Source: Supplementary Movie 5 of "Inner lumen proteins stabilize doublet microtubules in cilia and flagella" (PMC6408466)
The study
The authors ask what gives the doublet microtubules of motile flagella their mechanical robustness, using the green alga Chlamydomonas and mutants lacking the flagellar proteins FAP45, FAP52 or both. A doublet is a complete A-tubule with an incomplete B-tubule attached.

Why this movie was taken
It is the wild-type recording in a set comparing genotypes. Flagella were stripped of membrane, the axonemes frayed with ATP, and doublets adsorbed to mica in buffer at room temperature. High-speed atomic force microscopy scans the surface with a tip about 1–2 nm wide that taps intermittently. There is no fluorescent marker; the colour scale is surface height, brighter normally meaning higher. At time 0 the tapping force was raised at a chosen spot to push the tip into the B-tubule and make a small hole; normal imaging then resumed. Single panel, printed clock from -1 s to 62 s, about 1 frame per second. Scale bar 100 nm.

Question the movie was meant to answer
After local damage by the tip, what happens to the B-tubule at and around that site over the next minute?

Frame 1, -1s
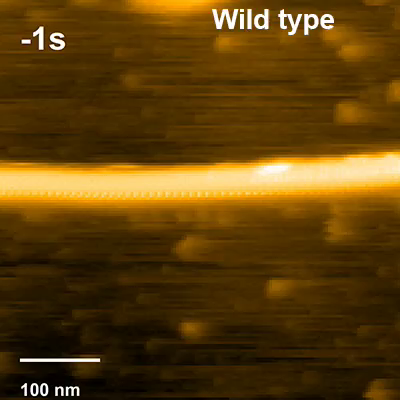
The object is one doublet microtubule from a Chlamydomonas flagellum, the structural unit that bends when the flagellum beats. From other work, its A-tubule is a complete ring of 13 tubulin protofilaments, and its B-tubule is an incomplete wall of 10 closed against the A-tubule at two junctions (PMC5418579, PMC6994238). In the axoneme, dyneins anchored on one doublet's A-tubule walk along the neighbour's B-tubule, and the resulting sliding is converted into bending, so the B-tubule wall is loaded at every beat. Structural studies place FAP45 and FAP52 inside the B-tubule lumen, FAP45 between protofilaments B7 and B8 and FAP52 near the inner junction (PMC6994238), where they probably brace the lattice. Both are present in this wild type. Making a small hole will test whether damage stays local or whether tubulin around the broken site peels away.

Before the push, the doublet is intact: it crosses the field unbroken, standing well above the mica, with no dip or gap. It measures roughly 40-45 nm across, as expected for a doublet slightly broadened by the tip. Regular dots along one flank suggest an ordered lattice. They lie about 10 nm apart by the scale bar, closest to the 8 nm tubulin dimer repeat, so lengths read from the bar may be up to about 20% too long. This frame alone does not tell which side is the B-tubule. A taller lump on the opposite edge is probably leftover axonemal protein.

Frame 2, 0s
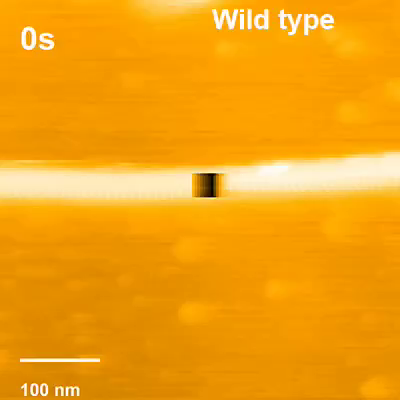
The doublet's wall is being loaded by the tip at one spot, with force probably high enough to break contacts between tubulin dimers in the B-tubule. The pressed zone is a sharp-edged patch about 40 nm along the doublet, roughly four of the dimer-scale dots, and 30 nm across. Its readings fall below the surrounding mica, which no hole in a microtubule could do, so they record the tip being driven down during the push rather than the true depth or outline of a wound. How many dimers were lost, and whether the A-tubule was spared, must wait for normal imaging.

Outside the patch the doublet remains continuous on both sides, faint dimer-scale dots persist along its flank, and the nearby lump stays attached. The blow has therefore not visibly unzipped the neighbouring lattice within this scan. That fits a well-braced wall, but it is too early to credit FAP45 and FAP52, because peeling could take seconds. The mica looks higher only because the height scale stretched.

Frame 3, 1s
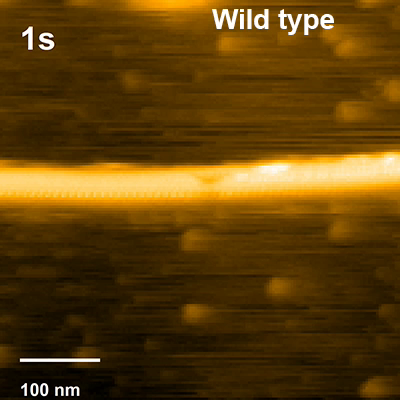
The B-tubule wall has taken a lasting but local injury. With normal imaging restored, a shallow notch remains where the tip pressed, so the lattice did not simply spring back. Tubulin dimers have probably been knocked out or pushed into the lumen, though a collapsed, still-attached wall would look similar. The notch is about 35-40 nm long at its widest, matching the pressed stretch, and tapers over roughly 20 nm across the doublet. Its floor stays well above the mica, so the doublet is not cut through. The tip may be reaching the lower lumen wall or debris, and this view cannot show whether the A-tubule was scratched.

The dimer-scale dots along the flank run almost up to the wound, fading only beside it, and both arms keep their width and height. One second after the blow, the broken protofilament ends are therefore not visibly peeling back. Whether they hold needs the following seconds.

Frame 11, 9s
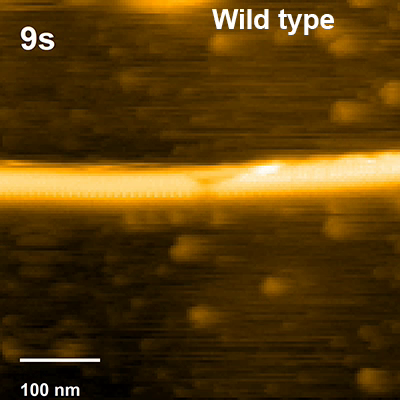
The wounded B-tubule is mostly holding, with a small, one-sided loss of tubulin that is already slowing. After allowing for drift, the notch margin away from the lump has hardly moved in eight seconds. The margin toward the lump has become a longer slope along the doublet's edge, retreating perhaps 10-15 nm, or one to two dimers. Most of that retreat comes in the first few seconds, by about 4 s, and the edge then nearly stands still. Probably a few dimers with broken neighbours, or loosened debris beside the lump, have come away, perhaps helped by the tapping tip. The growth is close to the resolution, so it is only provisionally peeling.

The slope suggests that protofilaments nearest that edge have lost more length than deeper ones, but lattice polarity is unknown here, so I cannot say whether plus or minus ends are retreating. Along the opposite flank the dimer-scale dots persist, and both arms keep their width. Lateral contacts, and possibly the lumenal proteins, therefore still confine the damage, although only the mutants can test the proteins' role.

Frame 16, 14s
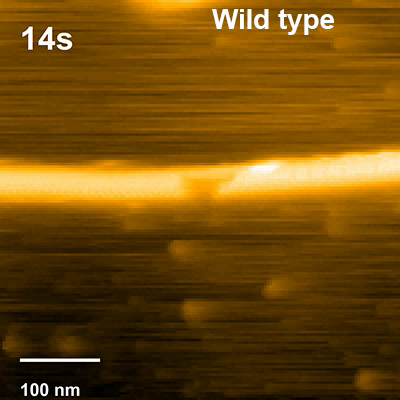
The B-tubule wound is now spreading both around the wall and along it, in quick steps. At 9 s a line of dimers along the dotted flank still bridged the notch. The breach deepened across the doublet by 10 s and opened that flank by 11 s, leaving a gap there about 30 nm long, or roughly three dimers per protofilament. Dimers left between the hole and the flank had probably lost their lateral neighbours and broke away, possibly helped by the tapping tip.

Lengthwise loss comes as sudden retreats separated by still frames. The lump-side margin drops back about 10 nm by 11 s, and the far margin about 6 nm by 11 s and another 10 nm by 13 s, so each edge loses about one or two dimers. Midway across the wall the hole lengthens from about 20 nm at 9 s to 45-50 nm by 13-14 s, so my earlier view that the damage was confined and one-sided no longer holds. Even so, both arms stay full-width and there is no runaway unzipping.

A strip along the lump-side edge still spans the gap, and the floor stays above the mica. The surviving material may be the A-tubule or remaining B-tubule wall. The fainter dots at 14 s come with a noisier scan, so they do not show lattice loss.

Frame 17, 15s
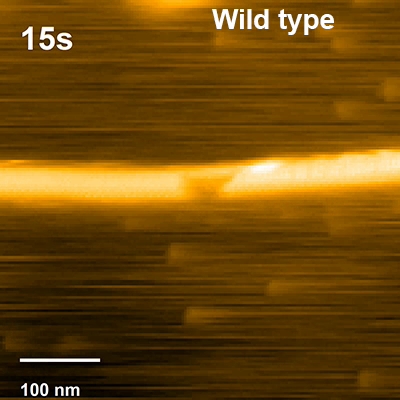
The B-tubule wound loses a little more at one corner over this second, then otherwise stands still. On the lump side, the corner of wall nearest the open flank sits about 5-8 nm further back, while the lump and the opposite margin stay in register, so drift does not explain the shift. That is a little less than one repeat of the flank dots and close to the resolution. It could be the loss of exposed dimers with few lateral neighbours left to hold them, or a shift in how the tip traced the edge after a noisy scan.

The deeper part of that sloping margin and the opposite margin hold their places, and the strip along the lump-side edge still spans the gap. Protofilaments with more intact neighbours therefore seem to resist peeling for now, although one second is too short to call the wound stable.

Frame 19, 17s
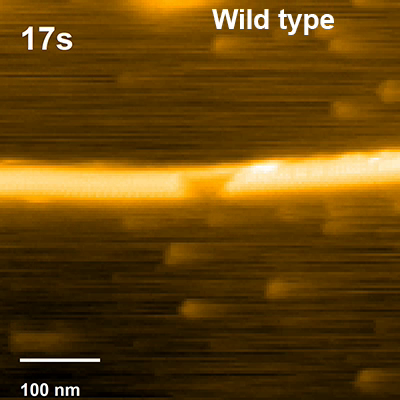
The B-tubule wound is nearly still over these two seconds. The lump-side corner, which stepped back at 15 s, has not recovered: it sits at most about 3 nm further back, well under one dimer, with the lump in place. An edge that stays back in three successive scans makes a real loss of about one dimer at that corner more likely than a change in how the tip traced it. The corner dimers probably had the fewest lateral neighbours, so they would detach first, perhaps with help from the tapping tip.

The opposite margin has hardly moved, and faint dimer-scale dots still run along that arm's flank. The strip along the lump-side edge also remains. The wall therefore seems to have reached a more stable outline, in which the surviving broken ends keep enough neighbours to hold. The difference between the oblique lump-side margin and the steeper opposite one could reflect lattice polarity or simply uneven initial damage. A faint patch on the mica beside the gap could be released tubulin, but similar patches lie elsewhere, so its identity is uncertain.

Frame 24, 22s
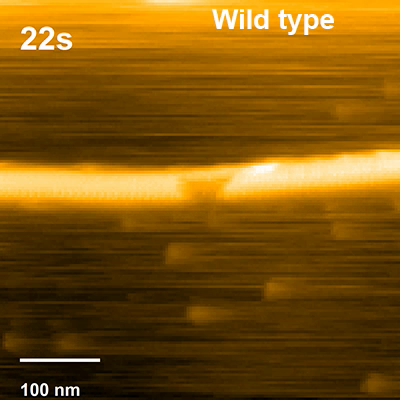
The B-tubule wound has stopped growing measurably over these five seconds. Both margins hold to within about 5 nm, less than one dimer and similar to the drift of the lump and mica particles, so the opening along the flank stays roughly 40-50 nm wide. The lump-side corner keeps the position it reached at 15-17 s, so the small loss there was lasting but did not continue.

The dimers with the fewest neighbours have probably already gone, leaving broken ends held by lateral contacts and perhaps by lumenal FAP45 and FAP52. Dimer-scale dots remain along the flank of the arm away from the lump, showing that its lattice is still ordered despite repeated scanning. The strip bridging the gap also persists, still compatible with A-tubule or residual B-tubule wall. Five quiet seconds suggest a pause, but later stepwise loss remains possible, and nothing here shows tubulin refilling the hole.

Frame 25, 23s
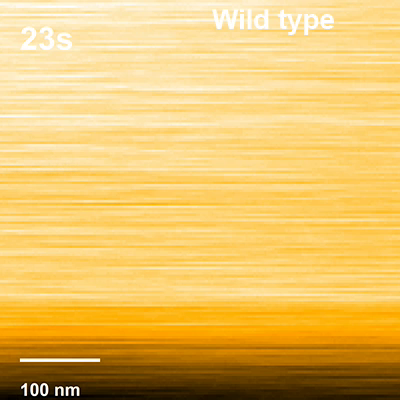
The doublet's state cannot be read at 23 s, so this second says nothing about whether the B-tubule wound grew, held or closed. The doublet, its lump and the mica particles all vanish together, replaced by featureless scan lines with a field-wide height ramp. A doublet that was intact on both sides of the wound a second ago would not depolymerise completely while every particle on the mica also disappeared. The tip has most likely lifted off or lost tracking of the surface, so this is a break in the recording rather than catastrophic peeling.

The pause in tubulin loss inferred at 22 s is therefore neither supported nor weakened. The broken protofilament ends may still be shedding dimers unseen. When the surface returns, any step in the wound's size will be ambiguous, because a tip regaining contact could knock out weakly held dimers as easily as spontaneous loss could.

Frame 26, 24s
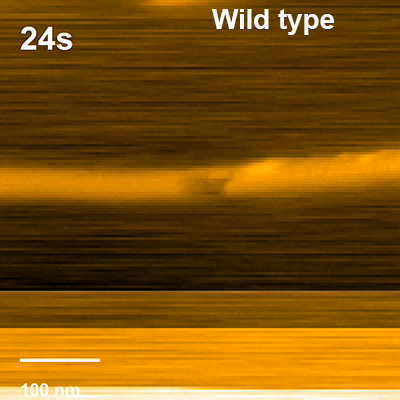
The doublet survived the lost second: both arms are back at nearly full width, about 40-45 nm, still joined by a strip along the lump-side edge. This supports the 23 s reading that the tip lost the surface and rules out wholesale disassembly. The B-tubule wound returns at the same place, beside the lump, with a low core about 40 nm long and a blurred outer extent of roughly 55 nm, so there was no large burst of tubulin loss while the surface was out of view.

The lump-side wall still ends in a sharp corner at the open flank, suggesting that its broken protofilaments held. The opposite margin is smeared, so losing or keeping a dimer or two there cannot be judged. The flank looks partly bridged by faint material, but the tip is still tracking poorly, with abrupt height steps across the mica, so this is no evidence of tubulin refilling the hole. The missing dimer-scale dots likewise do not show lattice disorder.

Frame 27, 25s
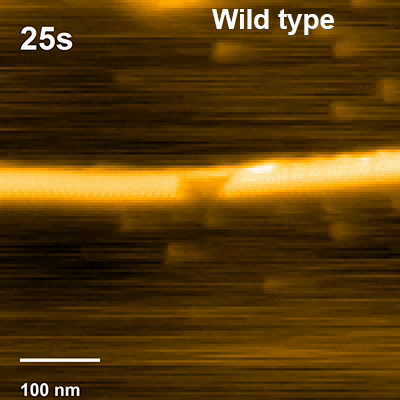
The wounded B-tubule came through the tracking loss with its broken ends largely in place. With the surface traced cleanly again, the opening along the flank is about 50 nm, at or just above the 40-50 nm range before the interruption. At most about one dimer may have gone, and the lump-side margin still slopes to a pointed corner. The far margin, smeared at 24 s, is now an abrupt step across the wall, so its protofilaments end at nearly the same position rather than fraying.

The faint bridge across the flank at 24 s is gone, which confirms it was poor tracking rather than tubulin refilling the hole. Dimer-scale dots run almost up to the far margin, so the lattice there kept its order, probably because intact lateral contacts, perhaps reinforced by FAP45 and FAP52, hold the remaining dimers. The strip along the lump-side edge still spans the gap, so the doublet remains mechanically continuous.

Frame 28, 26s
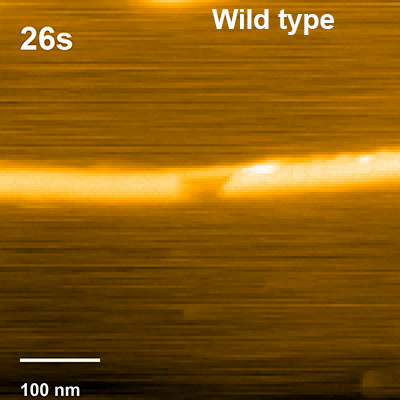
The B-tubule wound did not measurably change over this second, so the broken protofilament ends are still holding. The opening along the flank remains about 50 nm. The far margin is still an abrupt step, and the lump-side wall still slopes to a pointed corner whose position differs by no more than about 5 nm, less than one dimer. This weakens the concern that the tip regaining contact had loosened more tubulin, since no delayed loss has followed so far.

The strip along the lump-side edge still joins two full-width arms. The dimer-scale dots on the far arm have faded, but most particles on the mica have also become invisible and the background reads higher, so poorer surface tracking is a likelier cause than lattice disorder. Lateral contacts, perhaps reinforced by lumenal FAP45 and FAP52, probably still retain the exposed dimers. The hole's low floor shows no sign of refilling.

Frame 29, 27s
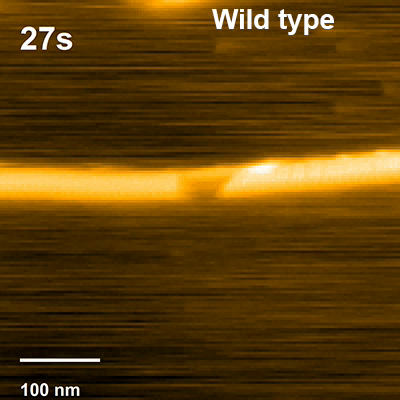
The B-tubule wound again held its size over this second, adding to the run of quiet frames since tracking returned. The opening along the flank is still about 45-50 nm. The far margin remains an abrupt step in the same place, and the lump-side wall still slopes to its pointed corner, with neither end shifting by as much as one dimer.

The mica reads lower again and faint cross-bands have returned on the lump-side arm, supporting the 26 s view that poor tracking, not lattice disorder, had hidden fine detail. The hole's floor looks slightly darker toward the flank, but the whole background darkened too, so this is not evidence of further tubulin loss.

The strip along the lump-side edge still joins both full-width arms. The exposed dimers are probably lost only rarely now, because their remaining lateral contacts, perhaps helped by FAP45 and FAP52, withstand repeated tapping. Nothing indicates refilling.

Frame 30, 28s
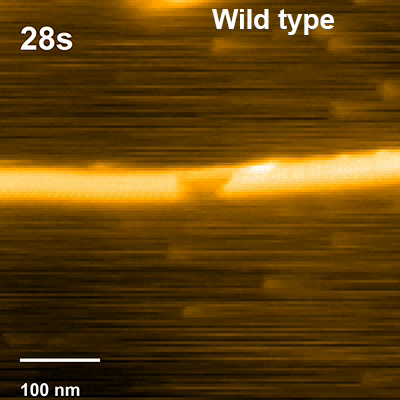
The B-tubule wound again did not measurably grow, so the broken protofilament ends are still holding. The far margin remains an abrupt step and the lump-side corner at the open flank stays within a few nanometres, leaving the opening near 45-50 nm. Deeper in the wall, the lump-side slope also keeps its place to within a nanometre or two.

Regular dimer-scale dots are again clear along the far arm's flank, almost up to the wound, and the mica particles have reappeared with them. This confirms that the fading since 26 s was poor tracking and that the tubulin lattice there stayed ordered.

The floor of the hole stays at the same fraction of the wall's height, so there is no refilling. The bridging strip persists, and intact lateral contacts, perhaps reinforced by FAP45 and FAP52, probably still retain the exposed dimers.

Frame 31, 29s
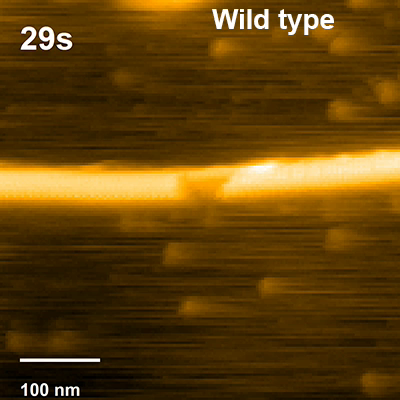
The B-tubule wound again did not measurably change, so the broken protofilaments have kept their ends through another second of tapping. The far margin is still an abrupt step, the lump-side corner and the slope behind it sit within a few nanometres of their 28 s positions, and the opening along the flank stays near 50 nm. Dimer-scale dots along the far arm are clearer and run almost to the wound, so the lattice there remains ordered.

The tip now tracks the mica better, and a faint patch on the mica beside the gap becomes visible. It could be shed tubulin, but particles across the whole field sharpened at the same time and the margins did not retreat, so it does not show a new release. The strip still bridges the gap, and nothing indicates refilling.

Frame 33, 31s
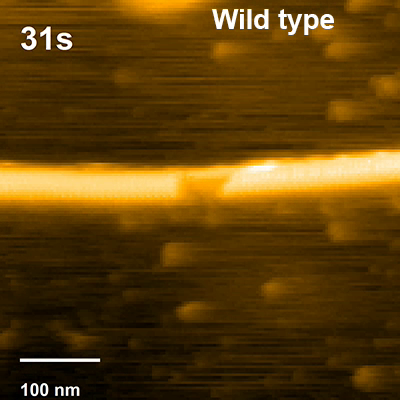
The B-tubule wound stays the same size over these two seconds, so its broken protofilaments keep their ends under continued tapping. The far margin is still an abrupt step, the lump-side corner at the open flank shifts by less than one dimer, and the opening remains about 50 nm. The strip still joins two full-width arms, and the hole's floor shows no sign of refilling.

Some loosely attached material on the mica far from the doublet changes shape or position by 31 s, while the exposed wall edges do not. The dimers at those edges are therefore probably held more firmly, by their remaining lateral and lengthwise contacts and perhaps by FAP45 and FAP52. The faint patch beside the gap also stays put, so it does not indicate fresh tubulin release. Dimer-scale dots on the far arm are clear at 30 s and weaker at 31 s with both margins unchanged, which fits varying tip tracking better than lattice disorder.

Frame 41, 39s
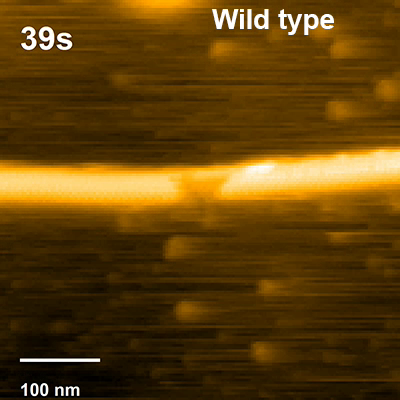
The B-tubule wound is still holding overall, but its far margin loses a small piece at 35-36 s. At the flank the opening stays near 50 nm, and the lump-side corner moves only with the few nanometres of drift shared by the lump and mica particles. Deeper in the wall, next to the bridging strip, the far margin is straight at 34 s, begins to notch at 35 s and carries an indentation from 36 s onward that reaches back up to about 10 nm, roughly one dimer, in the deepest rows. It appears abruptly and is there in every scan from 36 to 39 s, so one exposed dimer, or a short stack of them side by side, has probably come away, although the step is close to the resolution.

Dimer-scale dots on the far arm are clear again at 38-39 s and run almost to the wound, so lattice order persists behind that edge. Meanwhile, a particle far from the doublet disappears from its place and another appears elsewhere on the mica by 38 s. With no matching gap in the wall, this is probably loose debris rather than shed tubulin. The exposed dimers thus remain better anchored than some of this debris, and there is no sign of refilling.

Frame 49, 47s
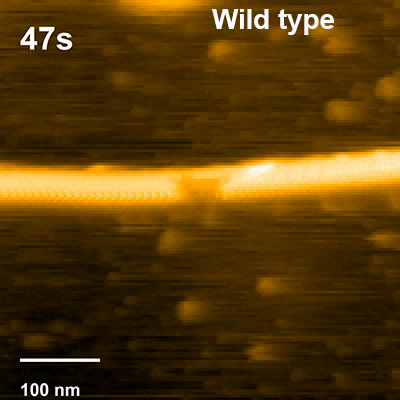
The broken B-tubule keeps holding through these eight seconds, although loose material briefly lodges in the hole. The opening along the flank stays near 50 nm, the far margin remains a steep step, and the lump-side corner shifts by less than one dimer. The small indentation beside the bridging strip is still present at 47 s and no deeper. That supports loss of about one dimer there, and its neighbours have not followed.

At 42-44 s streaky material appears along the flank of the lump-side arm, and at 45 s a patch about 25 nm long fills the lump-side half of the opening near the flank. It has shrunk at 46 s and is gone at 47 s. It lies well below wall height, so it is more likely debris pushed along by the tip than a repair of the lattice; the movie does not show whether it is tubulin.

Dimer-scale dots on the far arm fade around 42-44 s and are sharp again at 46-47 s, running up to the wound, so its lattice is still ordered. Particles on the mica shift and one appears far from the wall. Intact lateral contacts, perhaps braced by FAP45 and FAP52, probably still stop peeling, and there is no lasting refilling.

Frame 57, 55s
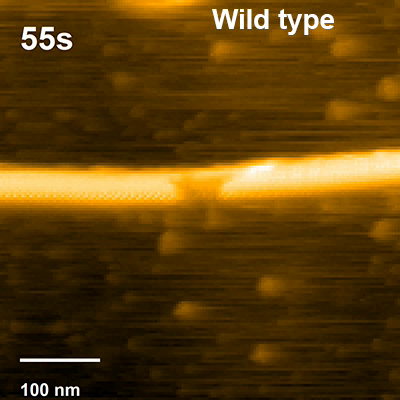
The B-tubule wound still grows by less than one dimer at any point, so the broken protofilaments keep nearly all of their ends almost a minute after the blow. The flank opening is about 50-55 nm. The far margin sits only a few nanometres further back, less than one dimer of possible loss. The lump-side corner and slope hold their places. The small indentation beside the bridging strip persists and creeps back by perhaps 4-5 nm, within the resolution, so the suspected single-dimer loss there has not clearly spread to its neighbours.

Regular dots run along the far arm's flank almost to the wound, showing ordered tubulin right behind the exposed edge. Meanwhile, one particle on the mica shifts and another disappears, so the tip can still move loose material while the wall edges stay put. Remaining lattice contacts, perhaps braced by FAP45 and FAP52, probably hold those dimers. The low floor varies slightly in height but does not rise to wall level, so there is no sign of repair.

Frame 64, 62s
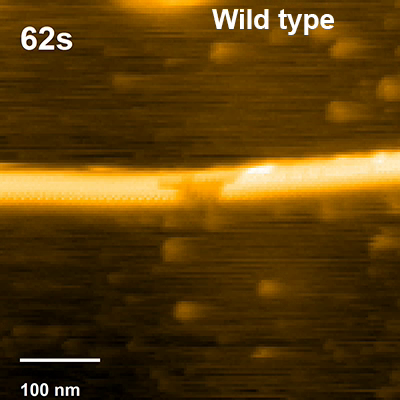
The B-tubule wound grows again, by a narrow lengthwise loss of tubulin rather than general peeling. The small indentation beside the bridging strip reaches further into the far arm at 56 s, has made most of its advance by 57 s, and becomes a squared-off slot that stays open to 62 s. It is now roughly 12-15 nm deeper than at 55 s, one to two dimers, while the lump and flank corners barely move, so drift does not explain it. Its width suggests only a few protofilaments, although the tip blurs that count. This strengthens the earlier reading of dimer loss there and shows that the long pause was not permanent.

Closer to the flank, the neighbouring wall still projects with ordered dots, and the flank opening remains about 50-55 nm. Exposed dimers probably detach along a weakened row, perhaps helped by tapping, while lateral contacts hold adjacent rows. After a minute, damage in this wild-type doublet has spread slowly and unevenly, without runaway unzipping or visible refilling. Whether FAP45 and FAP52 provide that restraint requires the mutants.

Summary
A flagellar doublet is a complete A-tubule carrying an incomplete B-tubule. Its wall is held by lengthwise and lateral tubulin contacts, probably reinforced by lumenal proteins such as FAP45 and FAP52. At -1 s the doublet was continuous, with regular dots about 10 nm apart by the scale bar, probably the 8 nm dimer repeat on a slightly stretched scale. The push at 0 s left a shallow notch about 35-40 nm long by 1 s, probably where dimers were removed or pushed in. Apart from a small early retreat on the lump side, the notch stayed confined to 9 s. At 10-11 s the remaining bridge on the dotted flank was lost, and by 13-15 s both margins had stepped back about 10-20 nm.

From 15 to 55 s the flank opening stayed near 40-55 nm, apart from the unreadable surface at 23 s. A roughly one-dimer indentation appeared beside the bridging strip at 35-36 s. A patch of loose material lodged in the hole at 45 s and was gone by 47 s. From 56 s the indentation lengthened by about 12-15 nm, mostly by 57 s, while adjacent rows held. The strip still joined both arms at 62 s, and no lasting refilling was visible.

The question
After local damage, the wild-type B-tubule loses a little more tubulin in brief episodes separated by long pauses, without extensive peeling along the doublet or visibly closing. The early notch opens through the flank and lengthens (10-15 s), holds with one small loss between 15 and 55 s, then extends as a narrow slot into the far arm (56-62 s). Wall beyond these margins stays full-width and ordered.

The movie answers this clearly for gross spread over one minute, but only partly for mechanism. Dimer-sized changes approach the resolution, tapping may contribute, and the A-tubule is not clearly distinguished. One wild-type doublet cannot show whether FAP45 or FAP52 causes this restraint. The companion recordings of the same set point that way: in the fap45fap52 doublet the gap runs outward in both directions, exceeds 100 nm by about 7 s and leaves only a narrow strip across the field by about 50 s; the fap45 gap spreads more slowly, and the fap52 gap stays small. Each is a single doublet, and the force of the push may differ.

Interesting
First, the wound opened through the flank as its margins stepped back, and only later extended along a few rows. Dimers stranded between hole and flank may have lost their lateral neighbours. I am fairly confident of the order, less of the cause. Repeated pushes with varied tapping force and scan interval would separate spontaneous from tip-driven loss.

Second, the late slot runs beside the bridging strip while rows nearer the flank survive, and the fap45 doublet shows a similar but longer slot beside its own surviving strip. The narrow remnant in the double mutant suggests that the strip is largely the A-tubule, so the slot may follow the edge where B-tubule wall meets A-tubule. It could instead mark patchy lumenal protein or damage from the push. The slot is convincing, its cause uncertain. Aligning slots from many doublets with cryo-electron tomography of damaged ones would test whether the same protofilaments are lost.

Third, the margins differ: the lump-side wall stays oblique after its early retreat, whereas the far margin is steep and later loses the row. Lattice polarity, initial damage or stabilisation by the lump could explain this; confidence in the cause is low. Polarity-marked doublets, with and without salt extraction of attached protein, would distinguish these.

